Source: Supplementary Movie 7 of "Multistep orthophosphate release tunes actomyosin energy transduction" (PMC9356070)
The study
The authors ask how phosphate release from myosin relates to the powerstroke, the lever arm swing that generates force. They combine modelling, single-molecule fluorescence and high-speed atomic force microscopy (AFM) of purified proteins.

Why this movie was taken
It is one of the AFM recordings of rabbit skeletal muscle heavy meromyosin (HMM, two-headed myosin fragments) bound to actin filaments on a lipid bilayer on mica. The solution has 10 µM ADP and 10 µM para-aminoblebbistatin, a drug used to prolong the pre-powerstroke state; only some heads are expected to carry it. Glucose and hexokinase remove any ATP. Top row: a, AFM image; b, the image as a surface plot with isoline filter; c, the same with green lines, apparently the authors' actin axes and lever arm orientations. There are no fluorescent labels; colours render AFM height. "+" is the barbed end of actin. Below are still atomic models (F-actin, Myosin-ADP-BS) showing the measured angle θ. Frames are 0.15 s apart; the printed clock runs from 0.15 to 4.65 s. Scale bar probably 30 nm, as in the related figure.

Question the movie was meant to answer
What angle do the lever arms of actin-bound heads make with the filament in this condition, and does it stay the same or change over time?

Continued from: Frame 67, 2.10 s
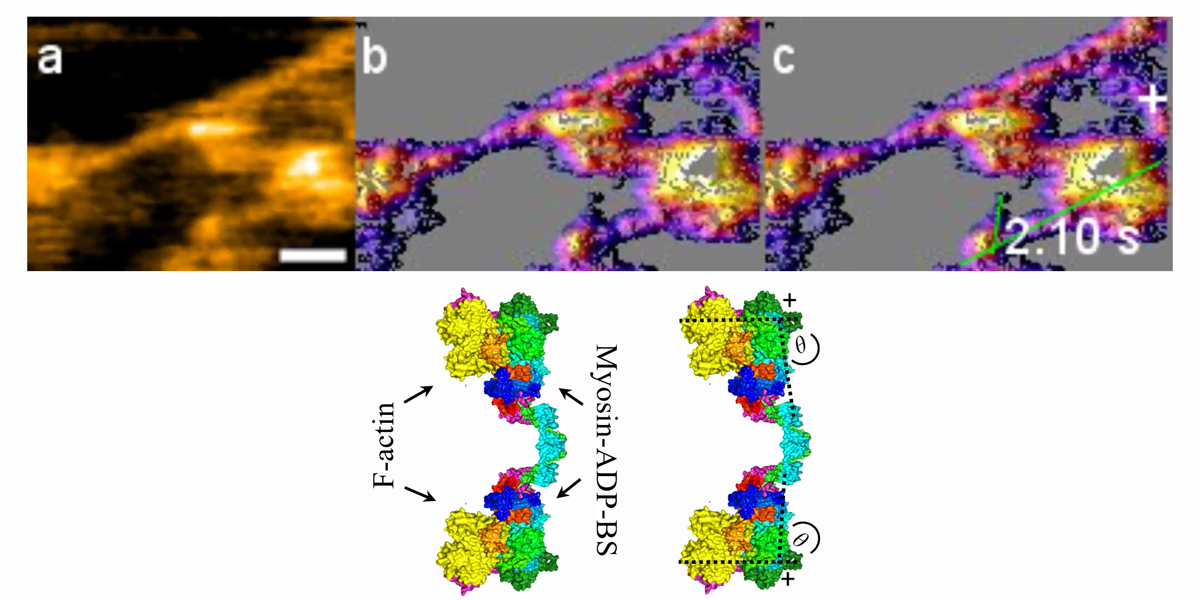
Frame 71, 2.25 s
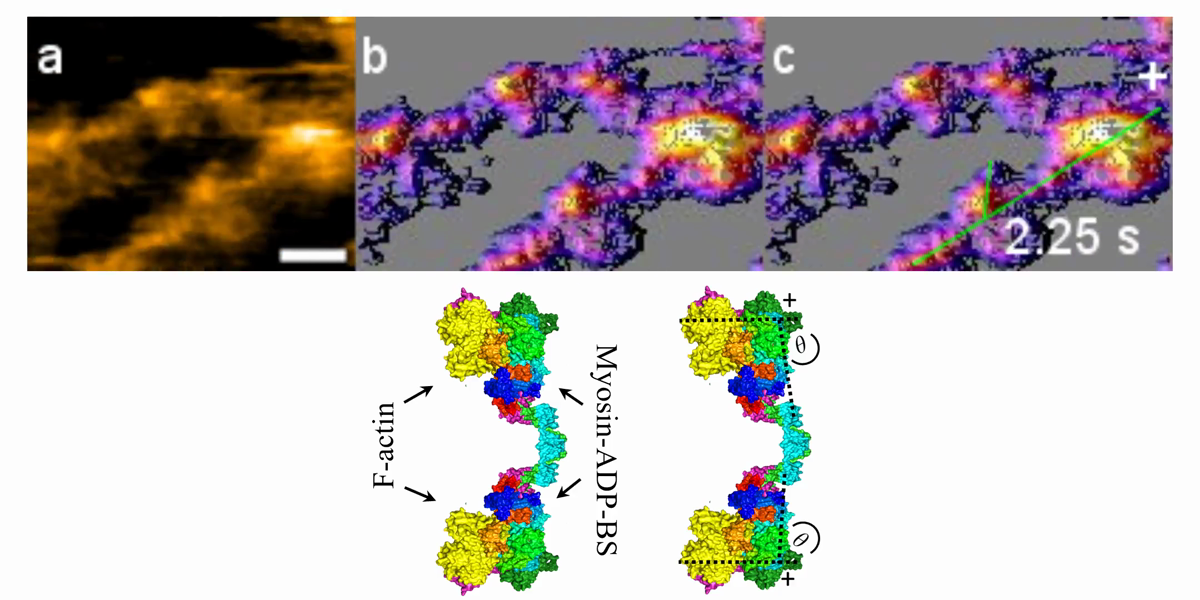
The marked head on the lower filament keeps its barbed-ward lean while its surroundings shift. Its lever arm is traced about 50° from the barbed direction, within tracing error of the 55° at 2.10 s. Its knob and the tall mass farther along the filament both move roughly 15-20 nm toward the upper filament's side, exposing more of the lower filament. Such shared displacement suggests drift or tip drag, with the head riding on its actin rather than rebinding. Holding the lean for an interval, unlike the quick return after 1.50 s, fits a settled ADP-like posture slightly better, but steady strain remains possible.

The cross-link has largely opened. The broad slanted body is gone, and the upper filament has become a bowed, knobbed ridge, streaked toward the barbed end, with only faint material near the tall mass. The link probably flexed, spread or released under filament motion; its earlier disappearance and return argue against calling this detachment.

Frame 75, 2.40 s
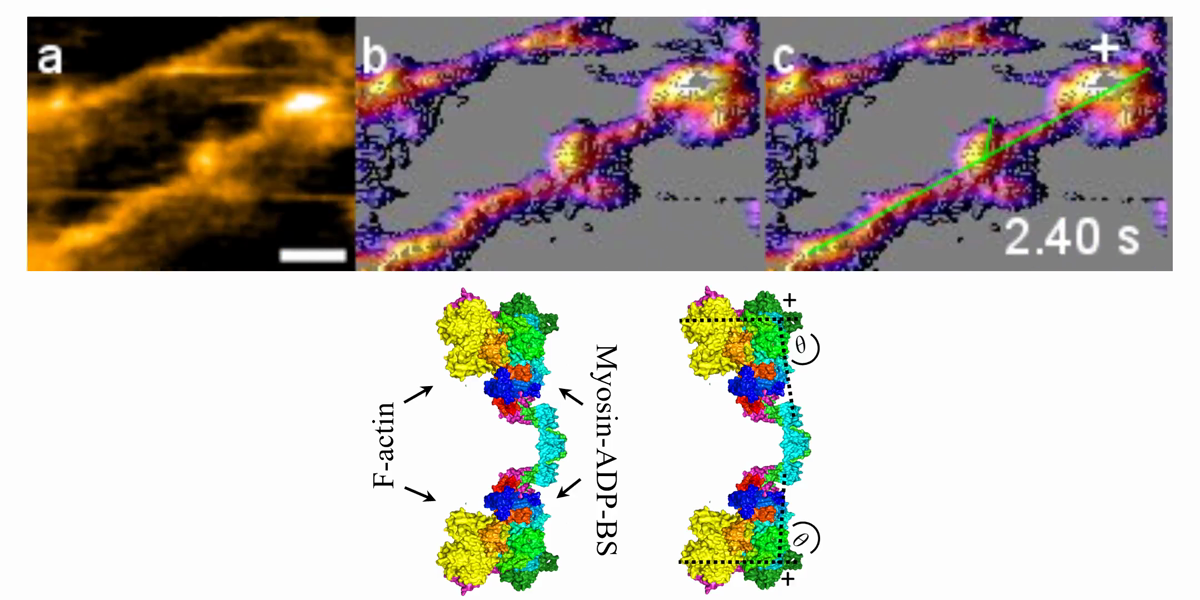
The marked head on the lower filament keeps its barbed-ward lean for a third consecutive trace, its lever arm still about 50° from the barbed direction. It does so while its knob, the tall mass and the upper filament all move roughly 15 nm the same way, as in the previous interval. The head therefore rides with its actin, which strengthens drift over local bending or rebinding. If this is one molecule, a lean lasting about 0.3 s through this movement looks more like a stable ADP-like posture than the earlier wavering. The head's drug occupancy remains unknown.

The filaments have also become cleaner. The lower actin is a continuous ridge with the head as a discrete knob, and a lower lobe on its opposite side could be another head or HMM. The upper filament has lost much of its knobbed texture, suggesting loosely held myosin settled or left. No raised bridge now crosses the gap near the marked head, so steady pull from the former cross-link becomes a less likely cause of the lean, although flattened HMM could still connect.

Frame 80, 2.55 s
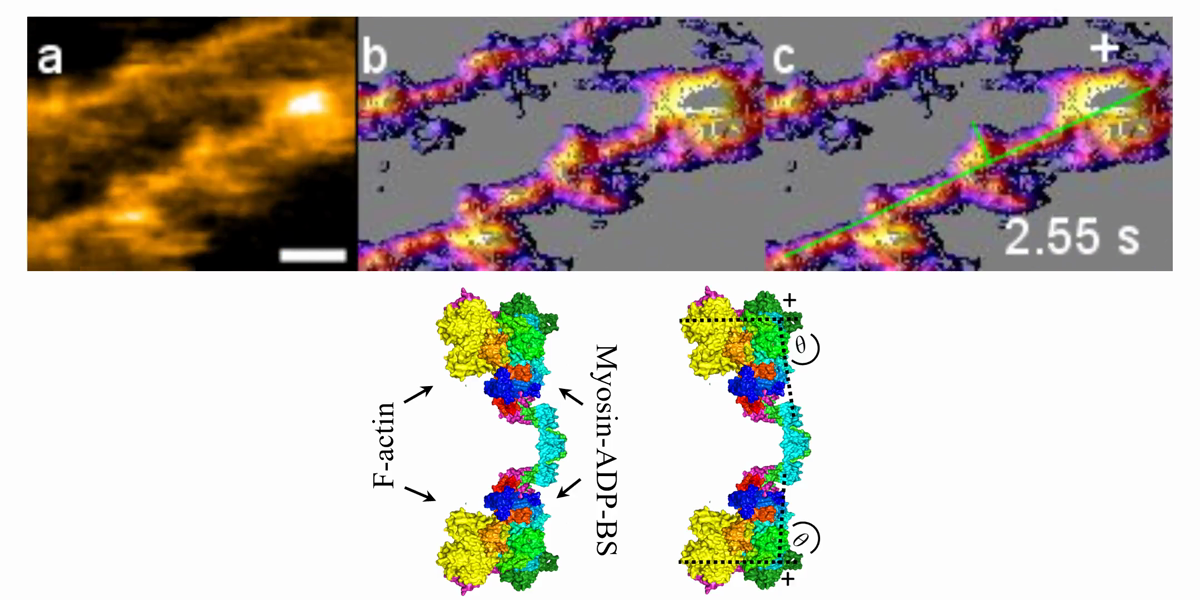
The marked head on the lower filament appears to reverse its lean: its lever arm is now traced at about 90° to the barbed direction, after three traces near 50-55°. The base stays within a few nanometres while the lever's far end moves roughly 8 nm toward the pointed end, so this is plausibly one head whose lever swung back within one interval. That is opposite to a powerstroke. My reading of a settled ADP-like posture at 2.40 s now looks too strong.

Without ATP, a normal cycle cannot reset the lever. Drug binding is a serious candidate: in the study's ADP-only recording, nearly all clearly traced levers lean at about 45-70°, so strain and thermal bending alone seldom give so upright a trace there. Earlier work proposed that blebbistatin with ADP holds myosin at the start of the stroke, although a crystal structure placed that complex nearer the stroke's end (PMC7582316). Strain remains possible, and the knob's lower, more pointed outline or a redrawn axis may exaggerate the swing.

A new tall patch, probably gathered or arriving HMM, sits on the same filament roughly 45 nm toward the pointed end, amid streaked protein. It could have disturbed the filament, but no bridge to the head is resolved. The opposite-side lobe and the tall barbed-side mass persist.

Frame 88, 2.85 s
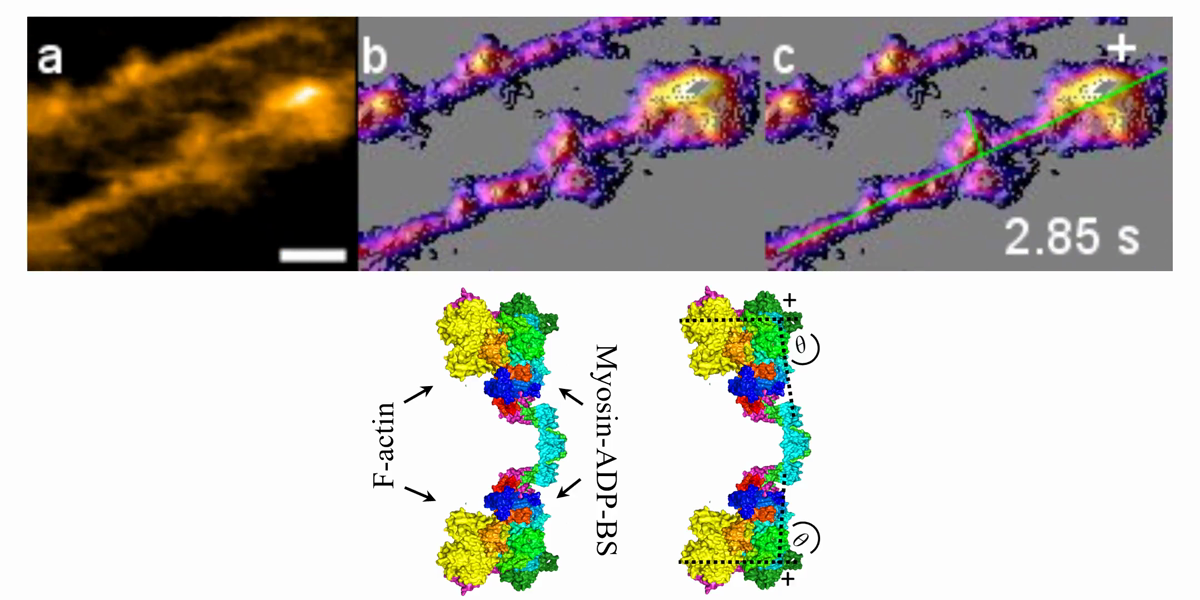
The marked head on the lower filament switches lever posture in each interval. Its trace leans barbed-ward to about 50° at 2.70 s and stands at about 85° again at 2.85 s, so the upright posture of 2.55 s was lost and regained. The base stays within about 2-3 nm while the lever's far end moves roughly 6-7 nm each way, and the head's projection in the height image also reaches farther barbed-ward at 2.70 s. If this is one head, it alternates between a lean like the ADP-only posture and a near-perpendicular, pre-powerstroke-like one. Neither direction needs an ATP cycle: drug release and rebinding or changing strain could produce it. At one image per 0.15 s, faster changes would be missed, and a few nanometres of tracing error could account for part of each swing.

The tall patch toward the pointed end disappears by 2.70 s, leaving continuous actin, as expected of loosely held HMM. The lever becomes upright again without it, so my suggestion that the patch disturbed the filament now explains the posture less well. The opposite-side lobe blends into the knob at 2.70 s, then stands out again, perhaps as a partner head. At 2.85 s the actin looks kinked there, making the local angle less certain.

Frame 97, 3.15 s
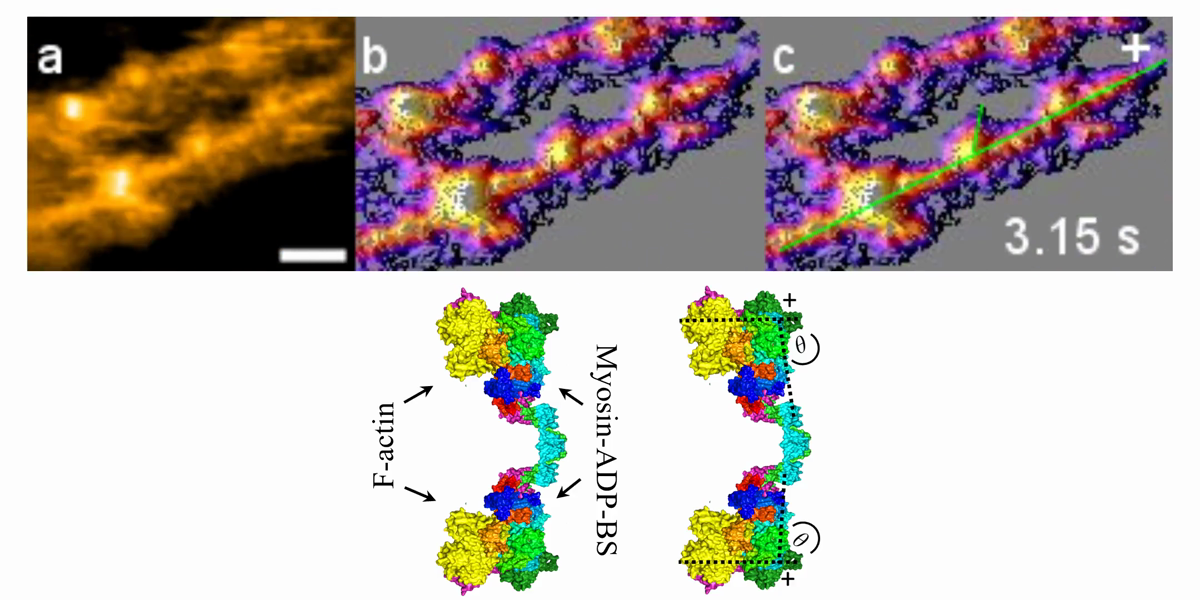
The marked head on the lower filament leans barbed-ward again. Its lever arm goes from roughly 85° to the barbed direction at 2.85 s to about 57° at 3.00 s, then about 53° at 3.15 s, with the base moving only a few nanometres. If this is one head, it has returned to its earlier lean without ATP and kept it for two traces, after standing upright at 2.55 and 2.85 s. That supports alternation between two preferred postures more than a gradual drift in angle. The direction is that of a powerstroke, as drug loss might allow, but reversible flexing under changing strain could also give it. A streak across the head makes the 3.00 s trace uncertain.

The barbed-side mass is still present at 3.00 s and gone by 3.15 s, exposing a knobbed, continuous lower filament. Its removal cannot have started the lean, and its pull is not needed to keep it. Tall knobs now stand on both filaments toward the pointed ends, probably relocated or newly arrived HMM. The opposite-side lobe is no longer distinct, so a partner head there remains unproven.

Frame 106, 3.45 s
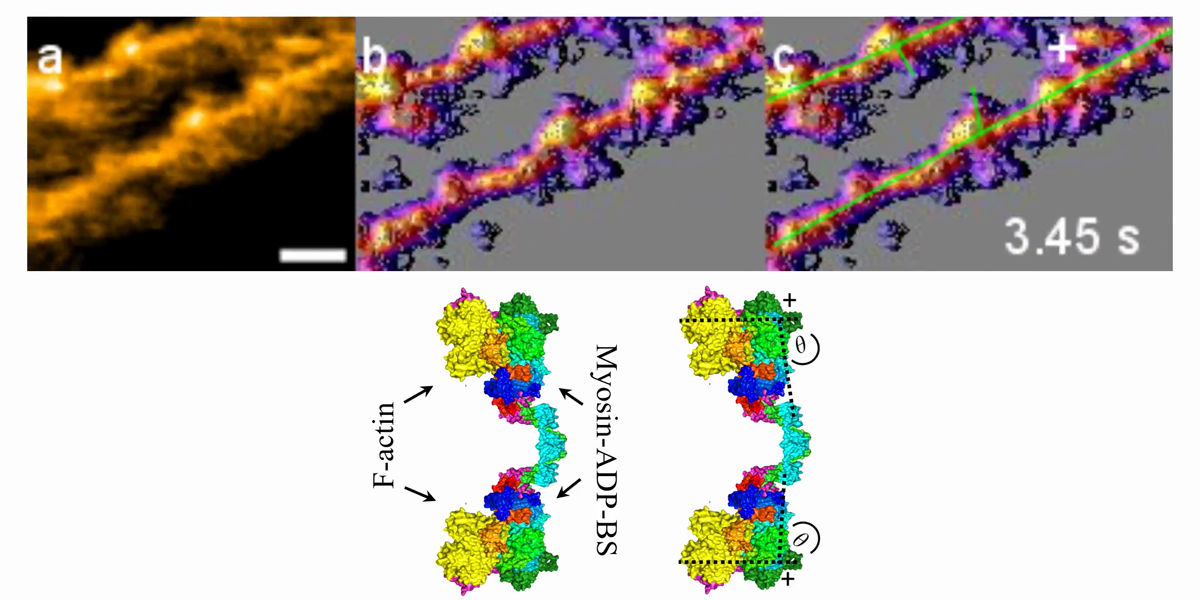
The marked head on the lower filament has partly returned toward upright while staying bound. Its lever arm is traced about 70-75° from the barbed direction, against about 53° at 3.15 s. No lever is traced at 3.30 s, when the knob briefly stands taller, so the path is unknown. This adds another reversal without ATP. The angle lies between the lean and the upright traces, so strain or flexing may add to any switching between two postures, although redrawing could account for much of the difference.

A second lever, on an upper-filament knob already present at 3.15 s, points into the gap at about 85°. Both knobs shift roughly 12-13 nm together by 3.45 s, nearly all after 3.30 s, as expected if drift carries bound heads. The lever ends lie about 20-25 nm apart, so no single bridging HMM is evident.

The tall pointed-side knob on the lower filament survives at 3.30 s but has shrunk by 3.45 s, leaving continuous actin, probably after loosely held HMM flattened or left. Faint material again lies opposite the marked head, so a partner head remains possible.

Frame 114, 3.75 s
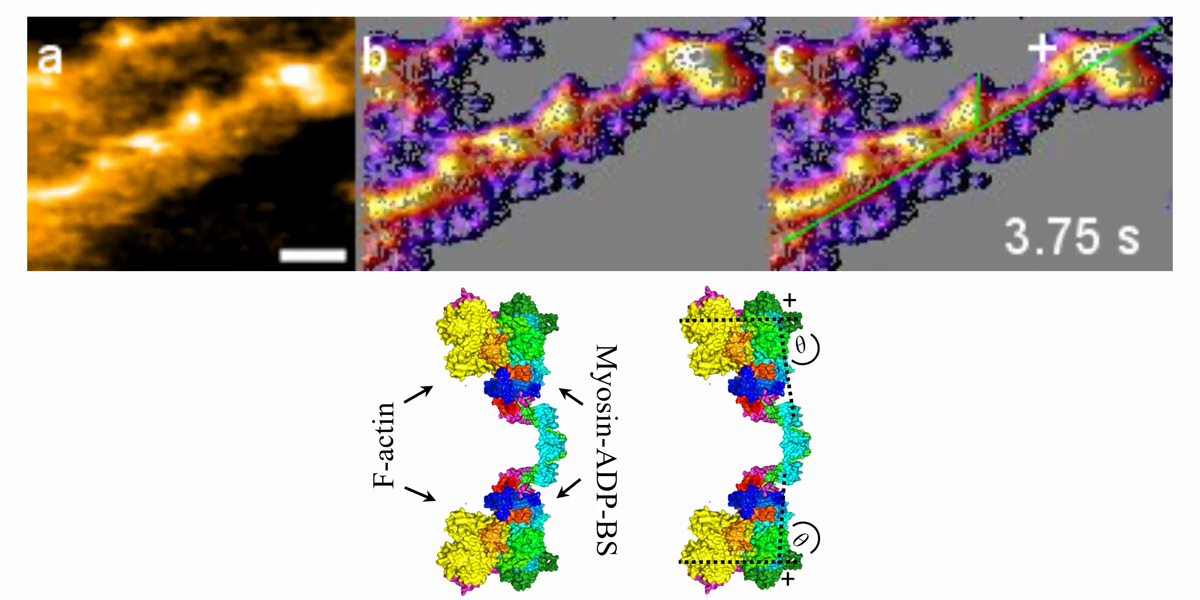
The marked head on the lower filament stays bound while its lever arm swings between a lean and a more upright posture. Its trace goes from about 70-75° to the barbed direction to roughly 35° at 3.60 s, the strongest lean so far, then back to about 55°. Its knob stays within a few nanometres, yet the traced base moves roughly 6-9 nm toward the pointed end and part of the way back, so redrawing probably exaggerates the swing. Another reversal without ATP argues against a single committed stroke; drug exchange, strain or a flexible lever could each contribute.

The upper lever moves the other way at 3.60 s, to roughly 105°, and the lever ends remain about 25 nm apart, again arguing against one bridging HMM.

By 3.75 s, a tall mass reappears toward the barbed end and taller knobs line the pointed side, probably mobile HMM gathering or arriving. The lower ridge now departs from the traced axis, making the angle less certain. The upper filament and its knob stay in place in the AFM image; they are largely missing from the surface plot only because it covers less of that side here.

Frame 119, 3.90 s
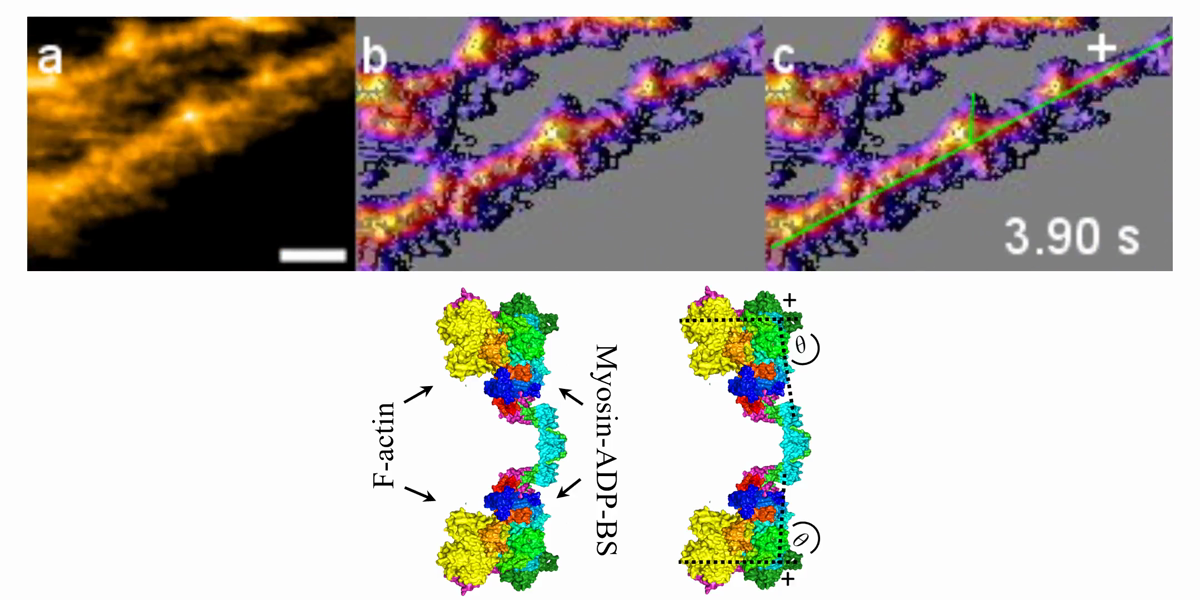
The marked head on the lower filament keeps its moderate barbed-ward lean while the protein around it clears. Its lever arm is traced about 57° from the barbed direction, essentially the previous angle, and its knob moves only a nanometre or two. The actin is straighter and lies closer to the traced axis than at 3.75 s, so this angle is more trustworthy. The lean also outlasts loss of the tall barbed-side mass, as it did around 3.15 s, suggesting that pull from such masses does not set it.

That mass is replaced by a smaller knob on continuous actin, and the pointed-side knobs flatten, probably as loosely held HMM leaves or settles. The upper filament and its knob keep their place, so the clearing did not extend to that head. A faint spur again extends opposite the marked head, perhaps a partner head or flattened HMM.

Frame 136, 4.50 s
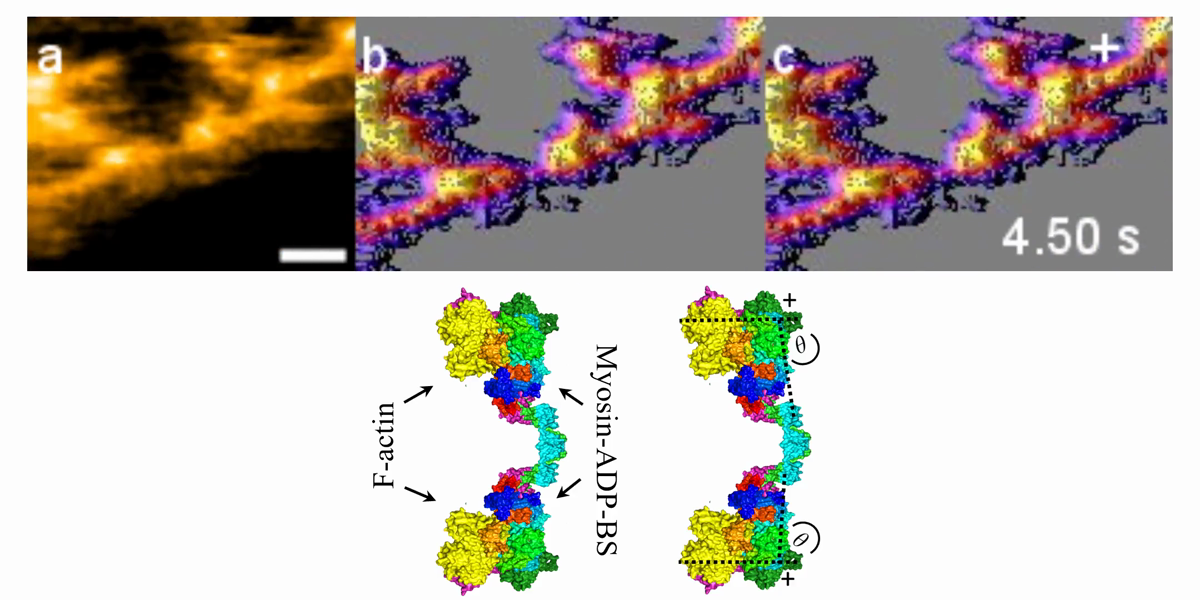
Two heads stay bound along the lower filament while the actin beside them is rearranged. The marked head is traced at about 74° to the barbed direction at 4.20 s, more upright than at 3.90 s. A second knob, roughly 40 nm toward the pointed end and visible from 4.05 s, leans to about 50°. That spacing is close to actin's half-turn of about 36 nm, so both heads probably use sites facing the same gap. Similar surroundings thus permit different lever postures, through unequal strain or drug occupancy. An upper-filament lever stands at about 85-90° at 4.35 s.

By 4.50 s the upper filament has lost its continuous course: an opening separates a tall pointed-side mass from a new cross-connection at the lower filament's barbed-side knob. The lower knobs shift less than about 10 nm, so uniform drift is not enough; the upper actin probably bent or was dragged by the tip, with HMM perhaps linking it to its neighbour. The pointed-side knob lasts about 0.45 s, longer than expected of the loosely held HMM I inferred there. No lever is traced at 4.50 s, leaving final angles unknown.

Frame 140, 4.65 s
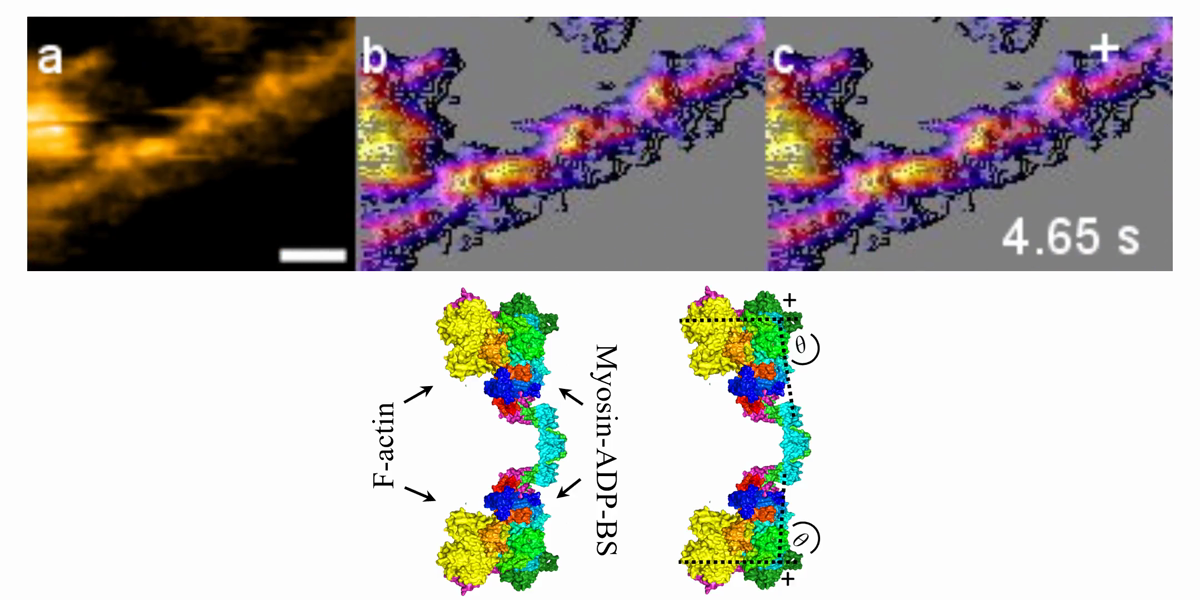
The upper actin loses its connection to the lower filament within one frame interval, while the heads on the lower filament stay bound. The cross-connection at the barbed-side knob is gone, leaving only a small patch at the field's edge and the tall, streaked mass toward the pointed ends. The three lower knobs remain within about 5 nm of their places, though they look lower. The upper actin therefore probably bent or was dragged away, and my suggestion that HMM linked it firmly to its neighbour looks too strong. An elongated knob, about 18 nm barbed-ward of the pointed-side head, could be its partner head or HMM that has settled.

No lever is traced, so the movie ends without a final angle. Across the recording, levers were mostly traced between 50° and 90° from the barbed direction and reversed repeatedly without ATP, most clearly at the marked head between 2.40 and 3.00 s. Heads thus stayed attached while their levers took both leaning and upright postures, through drug exchange, strain or flexibility. A single committed powerstroke was not shown, and height alone cannot identify drug-bound heads.

